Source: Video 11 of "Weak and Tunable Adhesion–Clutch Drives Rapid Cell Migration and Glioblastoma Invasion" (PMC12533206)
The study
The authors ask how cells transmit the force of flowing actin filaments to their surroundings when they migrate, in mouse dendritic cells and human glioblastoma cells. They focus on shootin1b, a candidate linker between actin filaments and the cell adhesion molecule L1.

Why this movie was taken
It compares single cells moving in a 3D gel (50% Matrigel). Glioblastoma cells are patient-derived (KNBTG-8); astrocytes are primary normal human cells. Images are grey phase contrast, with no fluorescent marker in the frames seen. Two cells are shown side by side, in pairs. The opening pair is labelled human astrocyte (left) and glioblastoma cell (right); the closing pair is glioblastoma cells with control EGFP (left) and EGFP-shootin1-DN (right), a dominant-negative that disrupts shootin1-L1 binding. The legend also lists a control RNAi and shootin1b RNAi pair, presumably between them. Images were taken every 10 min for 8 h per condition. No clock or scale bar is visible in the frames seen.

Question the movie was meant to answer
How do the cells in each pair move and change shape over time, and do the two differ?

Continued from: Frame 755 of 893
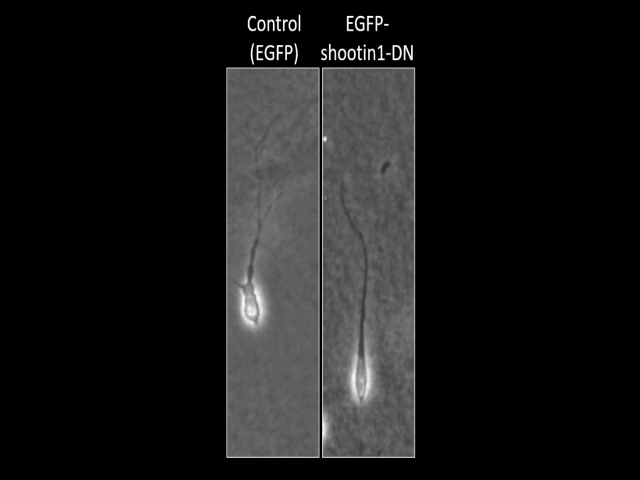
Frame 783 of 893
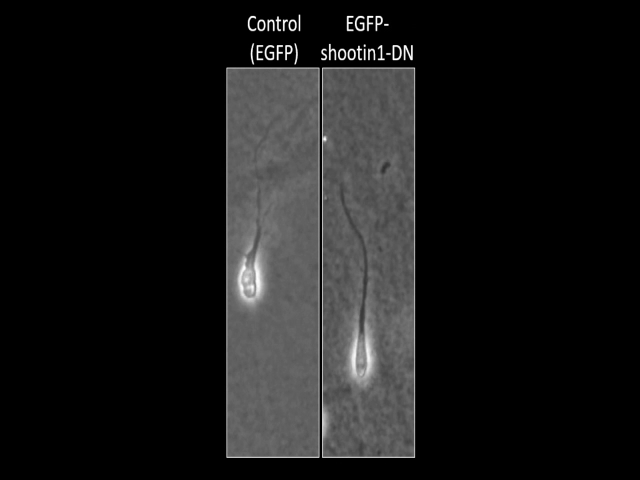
The DN glioblastoma cell now moves its body almost as far as the control, so disrupting shootin1-L1 binding has not removed its ability to turn front grip into advance. Its soma gains about 55% of its length while the process tip and bend hold. The largest step of its rear comes midway, just before and as a dark swelling appears in the process ahead of the soma; the pointed rear is rounded off, and advance then continues at a lower rate as the swelling broadens into the process base. The swelling thus accompanies the main step rather than preceding it. Contraction pushing cytoplasm forward into the process would give this order, as would forward pull with release of the rear tether. Residual L1 coupling or other linkers could supply the grip. The DN panel shows about seven new images to the control's eleven, so per image its soma moves at least as far as the control's.

The control soma advances about 65% of its length. It briefly becomes three-lobed, then two-lobed, then smoother, which favours active cortical contraction over one fixed tight pore. Its side arm fades, while the kinked forward arm holds its place, consistent with traction concentrated along that route.

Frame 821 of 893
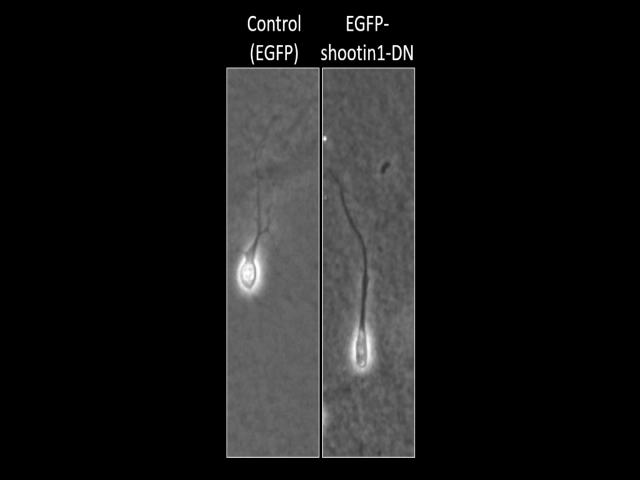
The control glioblastoma cell spends this last stretch gathering in its body and building new branches, while the DN cell extends its front again and lets its soma follow slowly. The control's two-lobed soma quickly becomes compact and phase-bright with a pointed rear. That rear then pulls in, by roughly a quarter of the soma's length in all, while the soma's front gains little, so rear contraction or release probably dominates over forward pull. A knobbed side branch sprouts and forks ahead of the soma, suggesting the front is sampling the gel again.

The DN process gains almost half a soma length at its tip, and its soma advances about a quarter of its length, at least matching the control here. Its grip is evidently reduced at most, not lost.

Both cells then freeze together, probably a held final image. Over the pair, the control soma travelled a little more than twice as far, in the same direction as the RNAi pair. However, the DN panel played about 30 different images against about 49 for the control. If all were taken 10 min apart, the DN cell was followed for less time, and the difference in speed would be only about 1.4-fold. The pair therefore fits a shootin1-L1 contribution to traction but supports it only weakly, and one cell per condition cannot establish it.

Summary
A glioblastoma cell migrates by sending a thin leading process into the gel and then drawing its soma along it. In the clutch model, shootin1b couples rearward actin flow to L1, so flow becomes traction. Phase contrast shows neither flow nor force. Each pair is described as 8 h at 10 min per image. Opening and closing images are held; between them most panels show a new image every two to three frames. The two RNAi panels and the EGFP control panel play close to the expected 49 images, but the EGFP-shootin1-DN panel plays only about 30.

In frames 113–249, the tumour cell advanced more than five soma lengths, alternating process growth, branching and soma surges. The astrocyte remodelled and slightly extended its branches and narrowed its rear while its body and tail stayed almost in place. In frames 367–521, the control RNAi soma advanced nearly three of its lengths; the shootin1b RNAi cell extended and retracted its process and moved its soma less than two, in small steps. In frames 661–821, the EGFP control soma advanced about three soma lengths in stop-and-go steps, with one brief backward slip. The DN soma covered less than half that distance, although its process kept growing and its body sped up around frames 763–771. Rear contraction probably assisted soma advance in several cells.

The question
Partly answered. The glioblastoma cell translocates and reshapes its soma while the astrocyte stays anchored (113 versus 249). The control RNAi soma travels about two and a half times as far as the shootin1b RNAi soma, most clearly at 425–467, with nearly equal numbers of images. The EGFP control outpaces the DN cell (661 versus 821), mainly at 693–755; at 783–821 their soma steps are similar. This last difference is less secure: it is about 2.2-fold in distance but only about 1.4-fold per image, and the movie does not show whether DN images were taken farther apart or over less time. Both perturbed cells still protrude and move, so traction appears reduced at most, not abolished. Agreement between two methods fits a shootin1-L1 contribution, but one cell per condition cannot establish it, and the astrocyte comparison cannot assign its difference to shootin1b. Force transmission itself is not shown.

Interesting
1. A dark swelling formed ahead of the soma around soma steps in the control (729–755) and DN (771–783) cells. In the control it appeared with the first step and the soma moved into it later; in the DN cell it appeared with the largest step. It may hold the centrosome, as in migrating neurons (PMC7490296), or be cytoplasm pushed forward by rear contraction, which process extension can trigger in olfactory interneurons (PMC11790904). Confidence is low: an earlier swelling (143) brought no prompt surge. Test by imaging labelled centrosome and nucleus, with and without blebbistatin.

2. The DN process outgrew its soma's advance, ending longer than it began (661, 821). Process elongation may need less L1 grip than soma pulling, or microtubules may drive it. The pattern is clear in this cell; the cause is uncertain. Test by measuring tip and soma speeds in many cells alongside gel-bead displacement.

3. Leading processes repeatedly forked and lost arms (213, 249, 451, 755). Branches may compete for traction to set direction. Branching is certain, but its link to soma speed is weak, since fork loss did not reliably bring a surge. Test by laser-cutting one arm and tracking the soma.

